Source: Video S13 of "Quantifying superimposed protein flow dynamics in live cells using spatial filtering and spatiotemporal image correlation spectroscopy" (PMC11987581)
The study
The authors test whether spatially filtering fluorescence time series before spatiotemporal image correlation spectroscopy (STICS), which computes local flow vectors from correlated intensity fluctuations, helps separate protein flows that overlap in the same images.

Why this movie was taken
It appears to be the unfiltered analysis of a human monocyte-derived dendritic cell transiently expressing LifeAct-GFP (F-actin, grey), which labels podosomes, micron-sized actin-rich adhesion structures. Single panel, confocal, one image every 15 s, pixel 0.14 µm. A title card reads 'STICS on Original Image (OI), ROI size 32 px' (about 4.5 µm). Arrows give local flow direction and speed; their colour seems to follow speed (no colour key seen). Each field uses 5 frames (1 min 15 s), stepped by one frame. Printed: K, field number; F, frames used; T, time (24m00s at the end). A dotted line outlines the analysed area. Scale bar 10 µm; reference arrow 0.5 µm/min. Which ROI-size version this is remains slightly unsure.

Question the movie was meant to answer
What flow directions and speeds does STICS report across the podosome area when the images are not filtered?

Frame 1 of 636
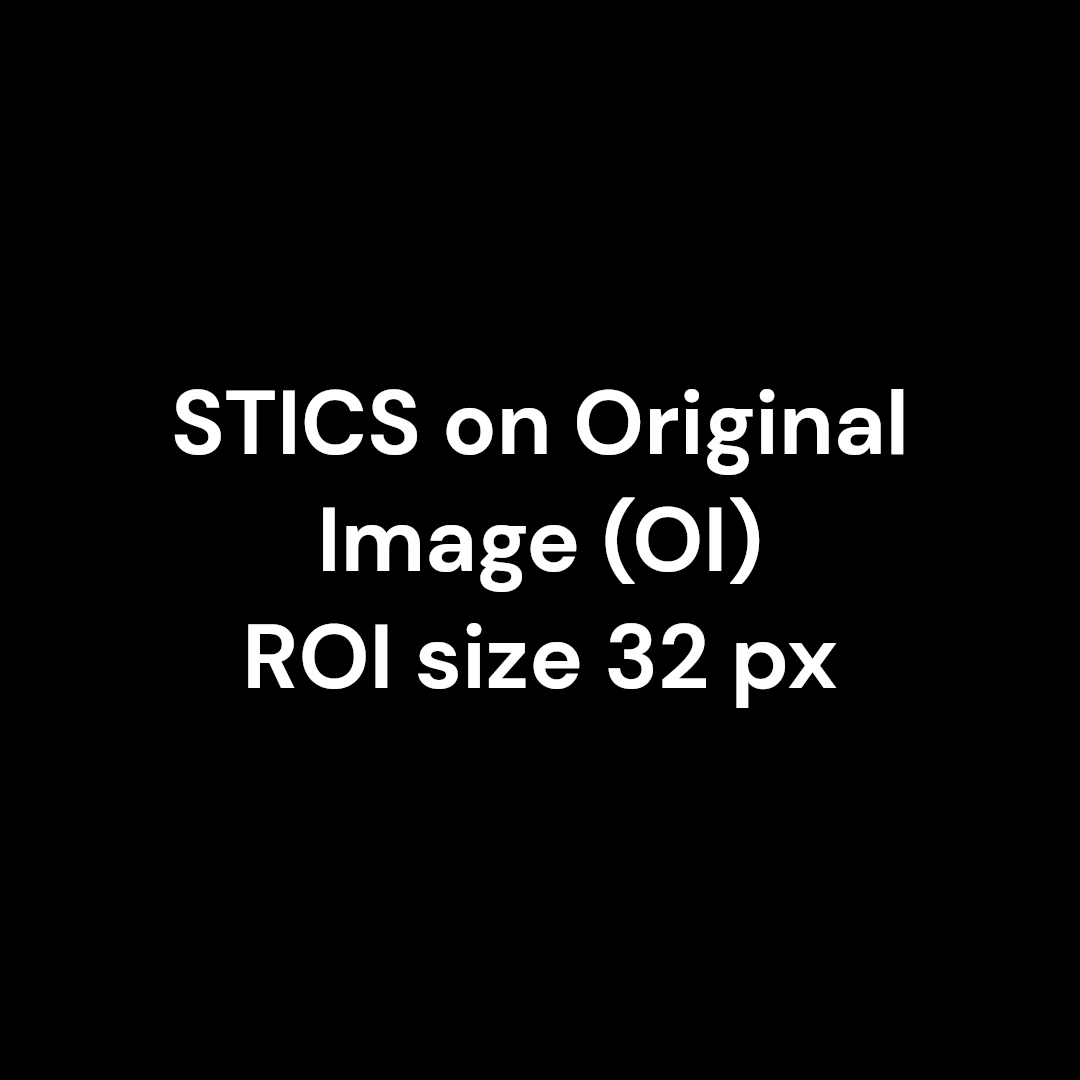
The system is the ventral actin cytoskeleton of a human monocyte-derived dendritic cell, which grips its substrate through podosomes. From other work, each podosome has a core of Arp2/3-branched actin, encased by linear filaments and surrounded by a ring of integrins, vinculin and talin. Two further sets of filaments radiate from the core: ventral ones bound by vinculin, and dorsal ones that carry myosin IIA and link neighbouring podosomes into clusters (PMC6858452). Core growth pushes down while the filaments pull, so core actin rises and falls over several minutes, often in step with near neighbours (PMC10202956), and whole podosomes form, drift and dissolve.

LifeAct-GFP binds F-actin in both cores and connecting filaments, so at least two kinds of motion share one signal: slow displacement of bright cores and movement of the dimmer network between them. STICS will fit one local vector to both. At 32 pixels, about 4.5 µm, each region probably holds several podosomes, so bright cores may dominate the correlation. Actin turnover within a core could also change its intensity without transport.

The cell's state cannot be judged yet, because this frame is only the title card, which names the original, unfiltered images and the region size. Podosome arrangement and flow remain to be seen.

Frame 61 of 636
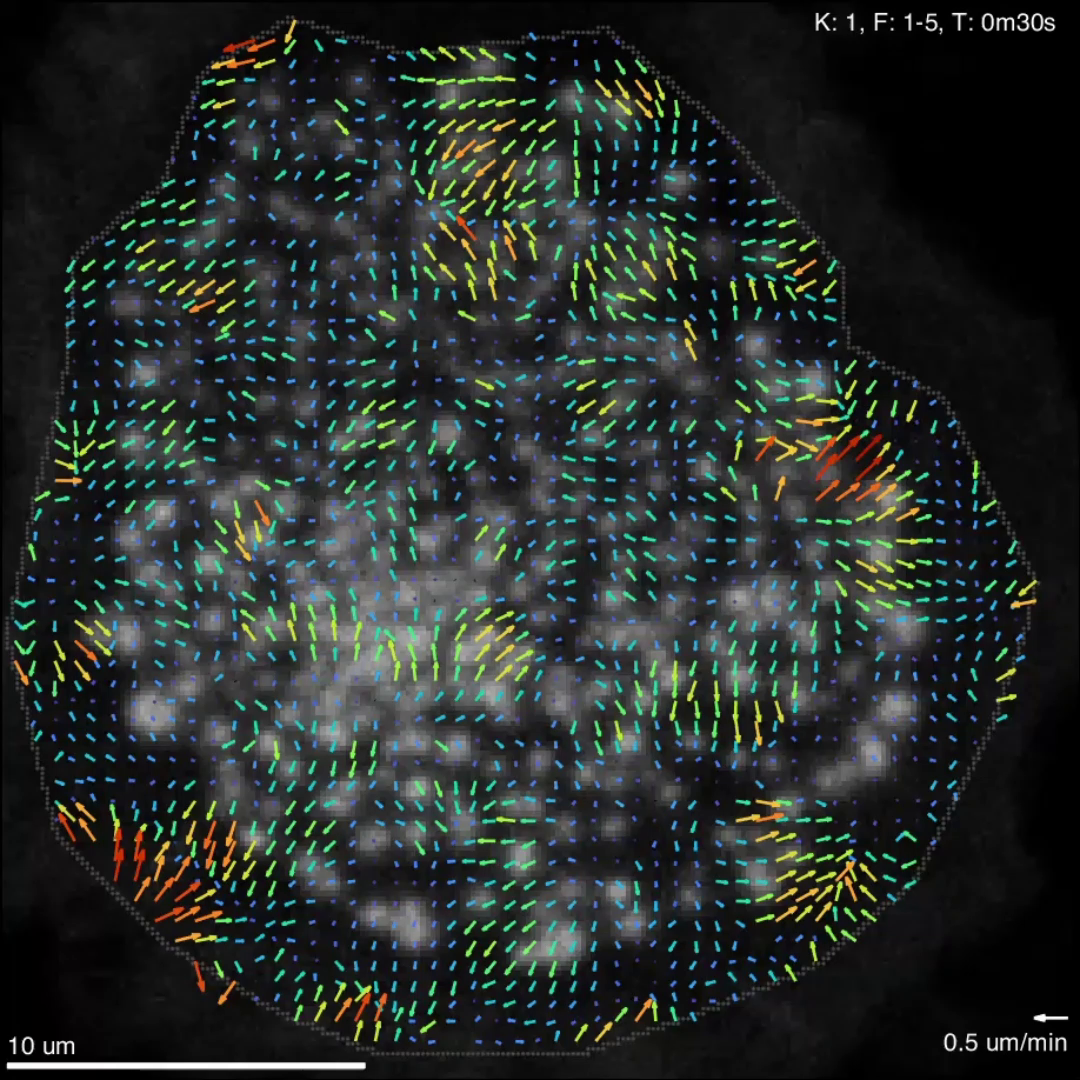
The dendritic cell has a ventral surface crowded with podosomes, about 265 cores roughly 1 µm apart, and their actin moves in local patches rather than as one sheet. LifeAct-GFP marks many separate cores, with larger, brighter ones or fused groups toward the lower side of the cluster. Left of centre, the cores are just as separate but sit in a brighter haze, perhaps dense connecting network; I call this the diffuse zone. Each 4.5 µm region holds about eight cores.

Over the first 75 s, most interior vectors are well below 0.5 µm/min, so the actin pattern shifts by only a fraction of a core's width. Neighbouring patches diverge: actin in the diffuse zone heads one way while a group to its right heads nearly opposite. Unequal myosin pulling between linked podosomes could cause this, but so could cores brightening and fading. Overlapping regions probably impose some of the smoothness.

Several of the fastest patches lie in the rim between the outermost cores and the dotted outline. That outline is the margin of the analysed area, not of the cell, whose thin actin border continues beyond it. Where cores are sparse and signal dim, these vectors may reflect thin actin flowing in from that border or poorly constrained fits.

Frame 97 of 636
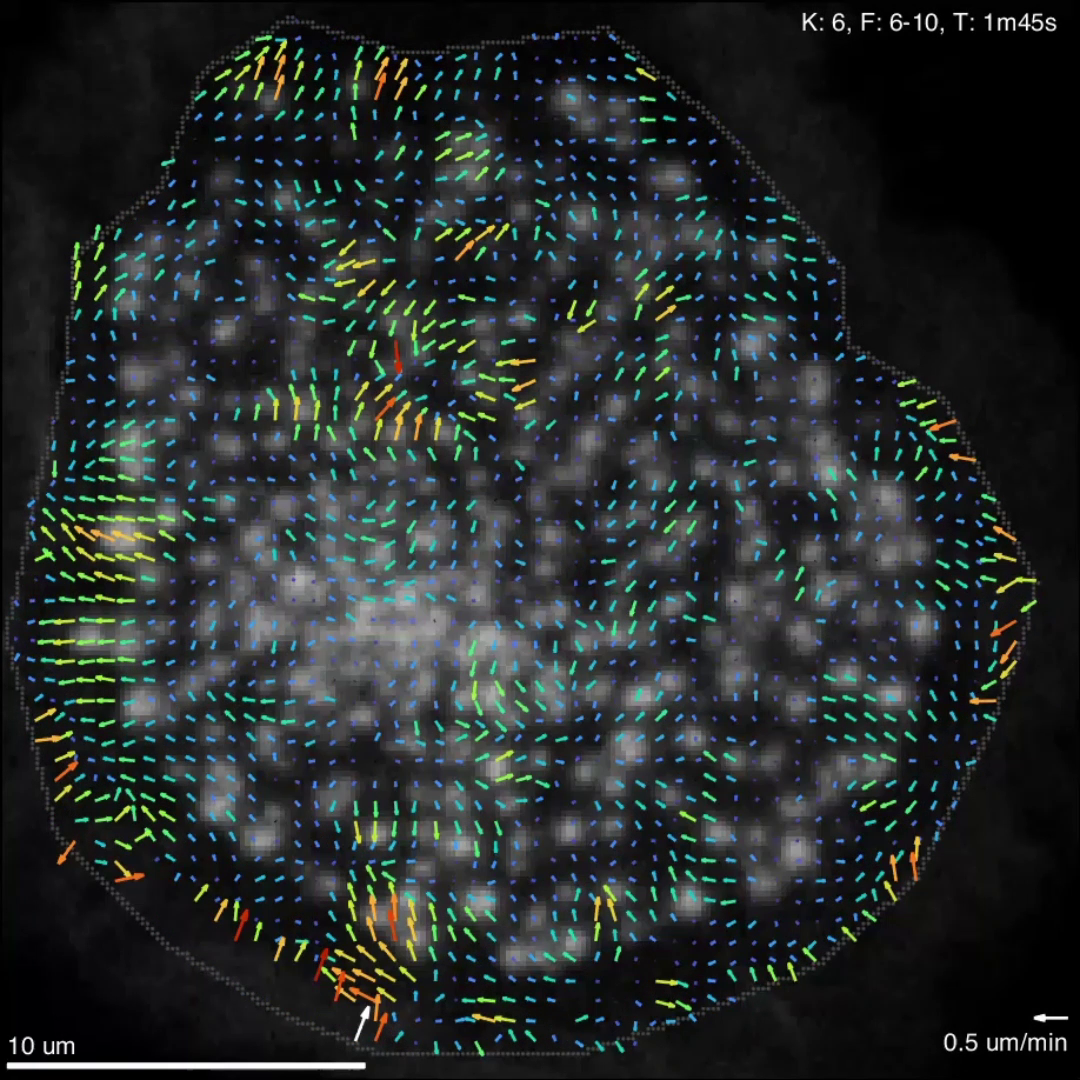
The podosome actin rearranges its local flow within about a minute, while the cluster itself stays in place. This window shares no images with the first, so the comparison is independent. The quick reorientation fits short-lived shifts in tension between linked podosomes, or cores gaining and losing actin out of step, better than steady transport across the ventral surface.

The fast patches near the right flank fade, and one below the diffuse actin zone flares and subsides. On the left flank, actin moves outward, fastest about 15 s ago and slower now. Because successive windows share four of five images, its apparent persistence is partly built in.

The diffuse zone remains, but the elongated, probably fused group near the lower right edge is no longer recognisable, and separate cores stand out nearby. Assembly and disassembly therefore probably contribute to some vectors. In the dim lower-left rim many vectors have vanished, yet those left still point mainly inward, as in the first window. Slow flow of thin actin from the cell border and a biased fit in weak signal both remain possible there. In dendritic cells, actin outside podosome clusters is known to flow steadily inward (PMC5062568).

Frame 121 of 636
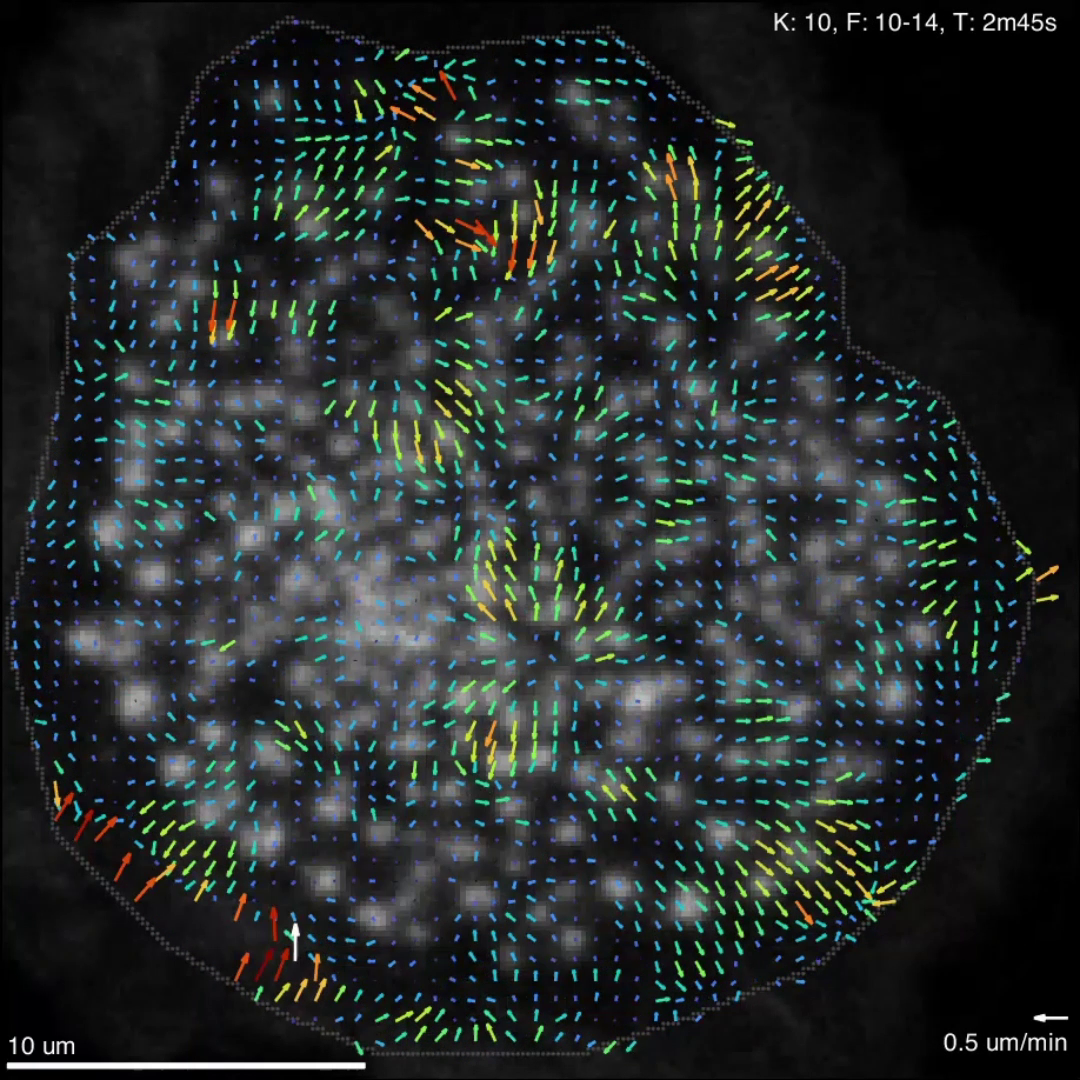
The podosome cluster keeps its place while its actin switches flow patches again, so no local movement outlasts a window or so. The left flank's outward flow dies away, and the fast patch at the lower margin peaks about 15 s into the interval and then vanishes. New patches arise along the upper-right flank and near the lower-right edge, and in the upper lobe fast vectors border a core-poor gap.

The diffuse zone dims only slightly, but its right end looks more granular, and vectors there run in roughly opposite directions about 4.5 µm apart. Connecting filaments may be slackening and spreading there, but local actin disassembly could give the same pattern. Near the lower-right edge, a bright core also seems to have faded where vectors speed up, which again favours turnover as part of the signal.

In the dim lower-left rim, fast vectors keep pointing mostly inward, now over windows that share no images with the first. Retrograde flow of thin actin from the cell border is plausible there, although weak signal at the edge of the analysed area could still produce a bias.

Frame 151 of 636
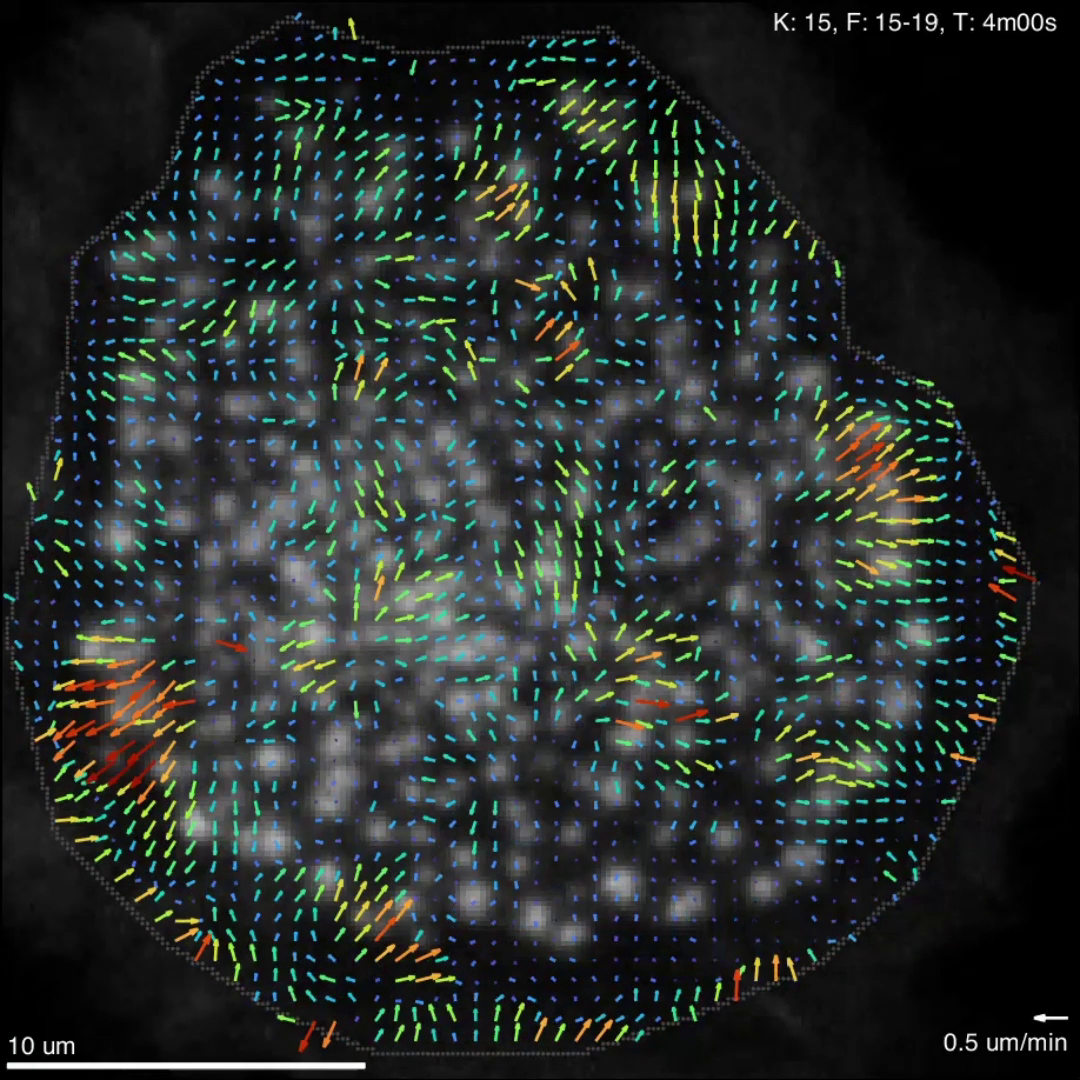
The dendritic cell's diffuse actin zone holds its brightness while vectors inside it briefly oppose one another, only about 3–4 µm apart. They strengthen over roughly 30–45 s and have mostly subsided by now. Because the zone keeps both its overall brightness and its number of cores, it has not pulled apart; a few cores or filaments changing out of step, or a short pull within the network, explains the opposition better.

On the left flank, outward vectors return and become among the fastest in the cell. A bright, isolated core there stays put and loses about a third of its actin from its peak as those vectors build, so much of this apparent flow may be core disassembly rather than transport. By contrast, well-separated bright cores in the lower right persist amid nearly still actin.

The upper-right flank reverses, from mostly outward to inward, in windows sharing no images, which argues against steady peripheral flow there. Vectors along the bottom rim still point mostly inward, keeping slow retrograde flow of thin actin from the cell border plausible.

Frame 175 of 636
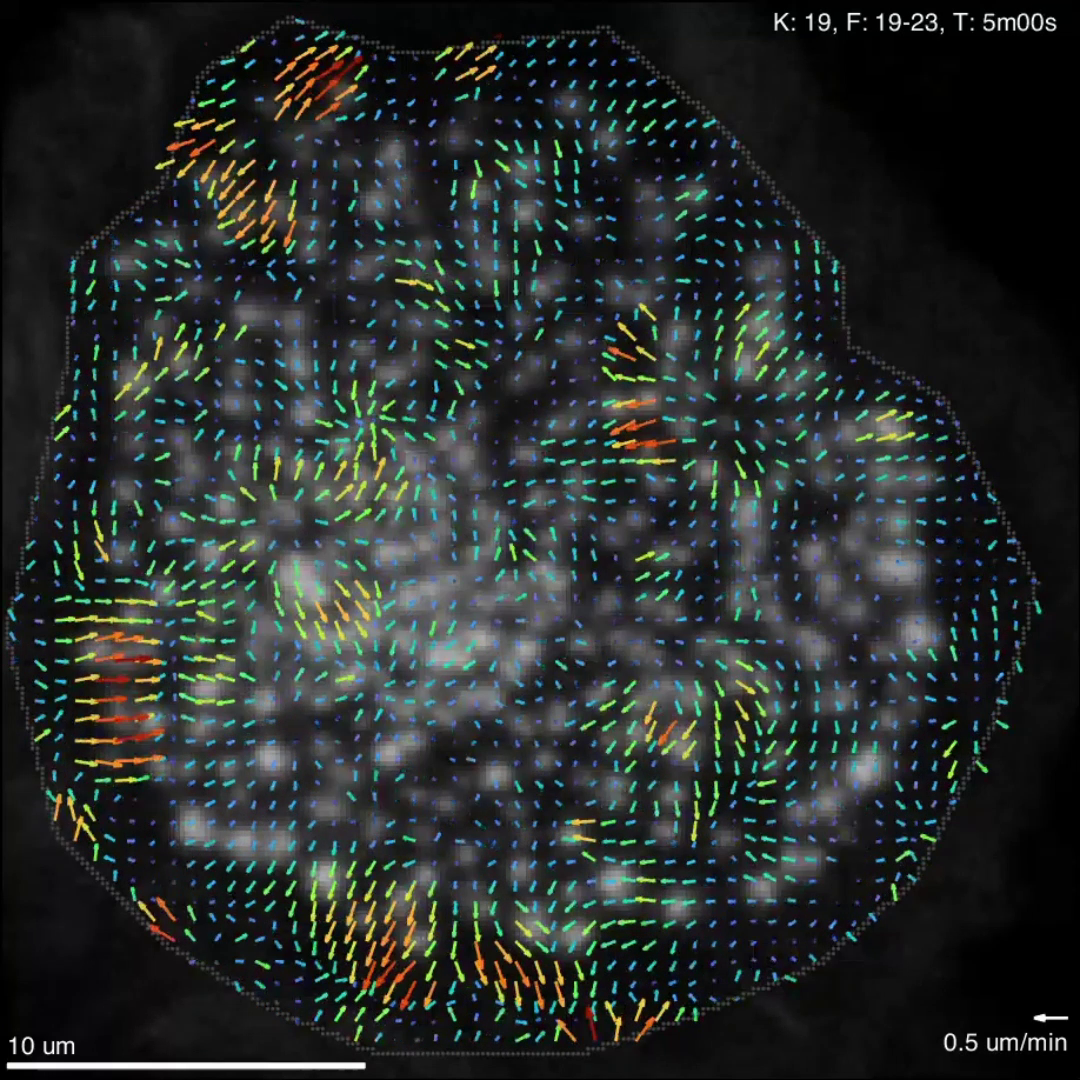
The podosome actin turns over in place, and flow on two flanks reverses within about a minute. On the left flank, outward vectors subside, pass through a mixed phase, then become fast and inward. Near the bottom margin, vectors around the podosomes switch from mainly inward to mainly outward, with inward ones left at the edge of the analysed area. These windows share only one image, so steady retrograde flow now looks less likely there.

Several bright lower cores have dimmed or vanished where outward vectors build, and the upright fused group in the lower left breaks up while cores below it form a row. Core loss and assembly could therefore produce much of this motion.

Vectors fan out from a core-poor spot in the upper right, probably through local disassembly, though network recoil could do the same. In the upper-left lobe, fast outward vectors also appear.

The diffuse zone brightens a little relative to its surroundings while keeping about the same number of cores, so the change lies mainly in the haze between them, probably connecting network, or in how much actin each core holds.

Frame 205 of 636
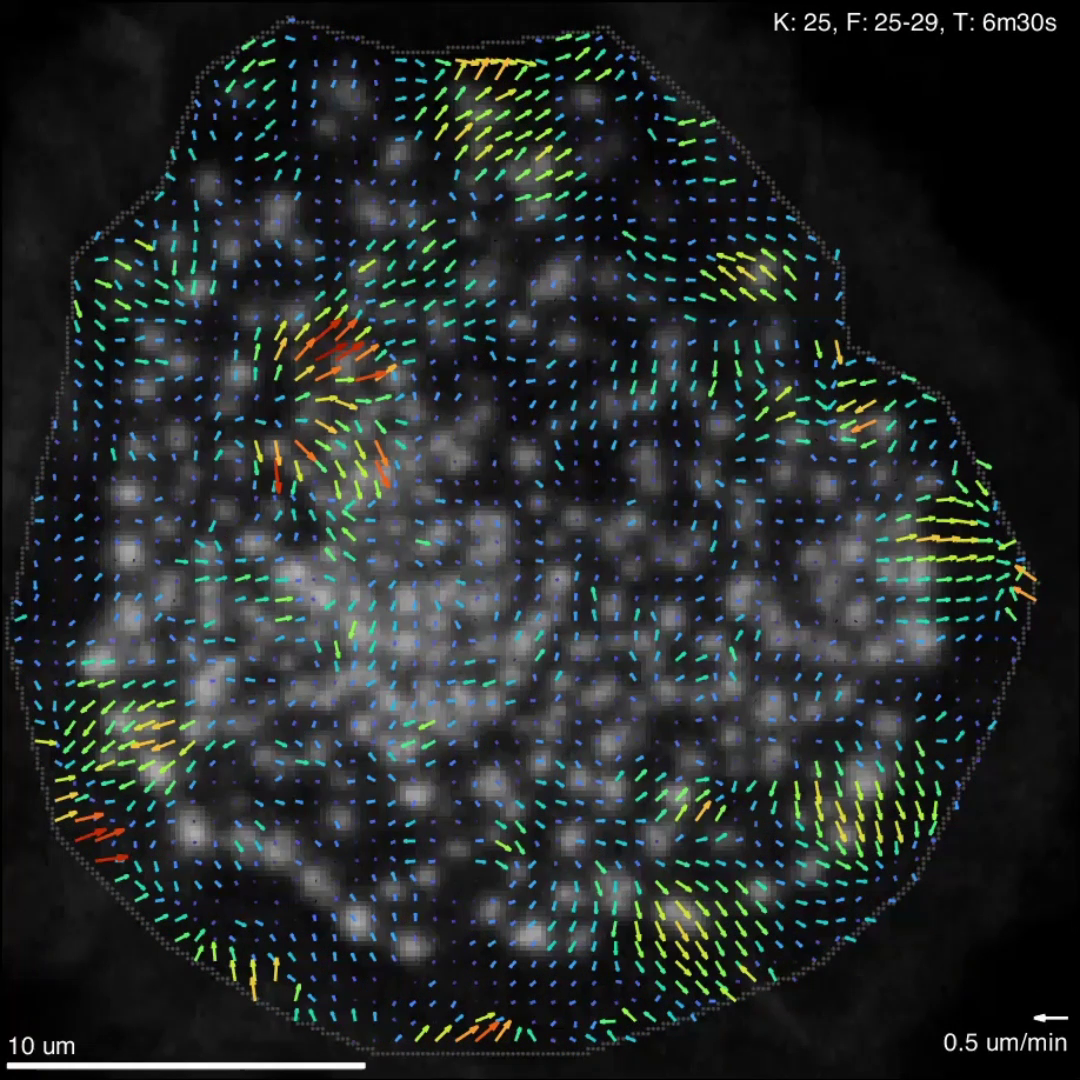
The dendritic cell reshuffles its podosome cores one neighbourhood at a time, and in this interval, whose end windows share no images, the fast vectors track places that gain or lose actin. Above the diffuse zone, a group of cores disappears and fast vectors fan out around the emptied spot within about 30 s. Core disassembly is the simplest explanation: as the middle dims, the correlation shifts toward the surviving cores. A recoiling network could contribute. A similar divergence in the upper-left lobe peaks in the first 15–30 s and is gone by 6 min.

On the left flank, inward vectors give way to slower outward ones by 5 min 45 s, and brighter cores now occupy that formerly dim area. Near the bottom, outward vectors fade, leaving an almost still row of cores closer to the margin. One core in this row brightens about threefold while staying within 0.3 µm, and its inner neighbour dims. Assembly in place therefore builds the row, with little real drift.

The diffuse zone stays bright and mostly slow.

